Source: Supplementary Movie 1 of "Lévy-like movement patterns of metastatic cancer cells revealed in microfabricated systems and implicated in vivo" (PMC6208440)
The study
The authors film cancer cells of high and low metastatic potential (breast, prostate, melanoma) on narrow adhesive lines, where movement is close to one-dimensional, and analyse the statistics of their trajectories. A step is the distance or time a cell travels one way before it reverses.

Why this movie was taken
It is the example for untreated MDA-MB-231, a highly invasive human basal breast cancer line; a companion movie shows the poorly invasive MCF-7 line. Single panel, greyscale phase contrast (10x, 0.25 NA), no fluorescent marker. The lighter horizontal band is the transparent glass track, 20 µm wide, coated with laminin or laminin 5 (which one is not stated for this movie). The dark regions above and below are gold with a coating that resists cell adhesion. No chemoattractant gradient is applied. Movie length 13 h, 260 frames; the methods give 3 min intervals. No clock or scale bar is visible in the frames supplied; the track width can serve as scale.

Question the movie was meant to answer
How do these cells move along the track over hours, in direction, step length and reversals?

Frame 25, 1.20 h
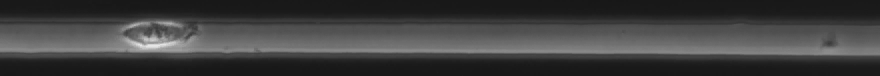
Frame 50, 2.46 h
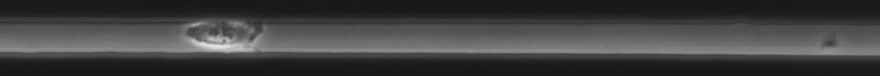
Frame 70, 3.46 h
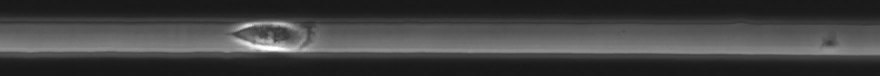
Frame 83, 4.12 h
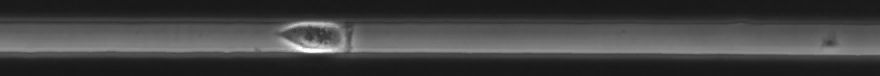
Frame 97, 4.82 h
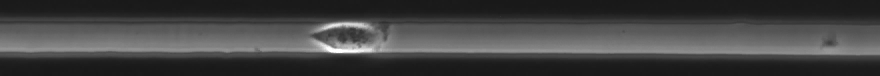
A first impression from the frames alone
The rear often protrudes within minutes of its own recoil. Seen: after shortening, the rear sends out a new process, for example by 0.85, 7.73, 8.38, 8.83 and about 10.7 h. Established: passive tension cannot push a tail backward. Inference: recoil may itself trigger protrusion by lowering membrane tension, freeing actin factors or briefly relieving rear inhibition, so release would be coupled to a reversal attempt.

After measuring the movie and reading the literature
Cell's tail sometimes regrows soon after snapping forward
In one crawling breast cancer cell the tail grew back within six minutes of 3 of its 7 largest forward snaps, but fair comparison times gave about the same rate, so the snap was not shown to trigger the regrowth.

The test this claim needs came out against it. In this one untreated cell, rear protrusion after recoil is no more frequent than after other forward extremes of the rear. The mechanism cannot be tested in phase contrast.

The cell crawls right for 13 h without reversing, its front advancing at about 0.54 um/min while its tail sticks, stretches and lets go. The regrowth episodes are real. At f166-169 the tail snaps in and a thin knobbed process appears one frame later. Similar sequences follow f16, f173 and, slowly, f212. They are not drift or duplicated frames. The 7.73 h example follows slow shortening, not a snap.

I tracked the rear through 260 frames, correcting 13 halo frames by hand. Of the seven largest fast recoils, three were followed by at least 5.4 um of backward extension within 6 min and five within 18 min, against 13% and 24% at other times. Length-matched times predict 1.1 and 2.7 (p about 0.08), and for recoils down to 9.5 um the matched excess is significant (9 of 20 against 2.9 within 12 min). But a recoil end is selected as a forward extreme. Controls that are also local forward extremes predict 2.6 and 3.5 of 7, and 7.0 of 21 where 7 were seen within 6 min: no significant excess. Surrogate traces agree. Without hand corrections the count is 2 of 7. Conversely, 4 of 19 rear protrusions follow the largest recoils, with 3.5 expected. The greatest shortening had no prompt regrowth.

A reversal attempt is not supported; no consistent front change accompanies recoil. No residual fibre was detected, though one below resolution is possible.

In the Rac1-inhibited cell, 2 of 7 snaps show a new process within two frames and 4 within four. The sequence recurs, but with no base rate this does not show coupling. The other four opened movies give little usable evidence.

Figs 1, 2 and 5 show trajectories; Supplementary Fig 14 reports occasional front-rear desynchronization but no recoil alignment. The nearest opened paper, PMC7380942, also on MDA-MB-231, finds transient rear GTPase oscillations, with the original pattern resuming after retraction. PMC6863396 links low rear tension to retraction.

Likeliest reading: a stick-slip tail plus intermittent rear protrusion. A moderate trigger effect could be missed with seven events; many untreated cells would be needed.

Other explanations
1) Recoil triggers rear protrusion, through tension drop, freed actin factors or relief of inhibition (about 12%). For: length-matched excess and f168. Against: excess vanishes with local-maximum controls; no prompt regrowth after f116, f72 or f46. Regrowth after 2 of 7 snaps within 2 frames under Rac1 inhibitor neither requires nor excludes a Rac route, as inhibition was not measured.

2) Incomplete release: a retraction fibre refills, or viscoelastic rebound (about 10%). For: the f168 process lies on the old tail's line. Against: no dark fibre in the vacated corridor at f167, f173 or f212 (minimum -0.007, +0.023, +0.001; background row SD about 0.006). A sub-resolution or halo-masked fibre is not excluded.

3) Tracking, halo or focus artefact as the source of the association (about 8%). For: small recoils include flicker, and hand correction raises hits from 2 to 3 of 7. Against for named examples, plain by eye.

4) Reversal attempt: not supported. The cell never reverses; front steps around recoils mostly stay at 2.0-3.0 px/frame, single positions 1.1-3.4 for the 7 largest, against 2.52 overall.

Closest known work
Nearest opened: PMC7380942 (passages), also MDA-MB-231. Rear holds high RhoA and low Rac1 until a wave from the front causes transient GTPase oscillations; after the rear retracts the initial pattern resumes. Same: intermittent rear dynamics around retraction in this line. Differs: the passages read do not align a rear protrusion to tail recoil, and the return to high RhoA argues against prolonged rear protrusion after retraction.

PMC6863396 (passages opened): in A2780 cells in 3D matrix and rigidity gradients, low rear membrane tension builds caveolae and activates RhoA, reinforcing retraction; the opposite outcome to the reader's inference. Different system.

PMC6208440 (source, passages and figures): same cells, front/rear desynchronization, no recoil-aligned analysis.

PMC7153896 (not opened, abstract): reversals at microlane ends. PMC10881163 (not opened, abstract): fibroblasts have abrupt retractions of a narrow trailing edge. From memory only: retraction-induced spreading concerns the leading edge; no front surge was seen here.

Left as new: only descriptive regrowth episodes in one untreated cell.

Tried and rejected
Darkness-threshold trackers failed in bright-halo frames; replaced by a local high-pass tracker with overlays and 13 hand corrections. A first test on many small recoils looked strong (20 of 35 against 11.8, p=0.001) and so did length matching for recoils of at least 9.5 um; both fail to allow for recoil ends being local maxima, and local-maximum controls remove the excess. A pre-event comparison (0 protrusions just before recoil) was dropped as biased by selection. An earlier count of 1 of 4 in the Rac1-inhibited movie was too narrow; with f54-69 viewed it is 2 of 7 within 2 frames and 4 of 7 within 4. Automatic tracking of that movie failed. Retraction-fibre search and front-surge search found nothing. Not possible here: laser cutting, tension, Rac or actin imaging.

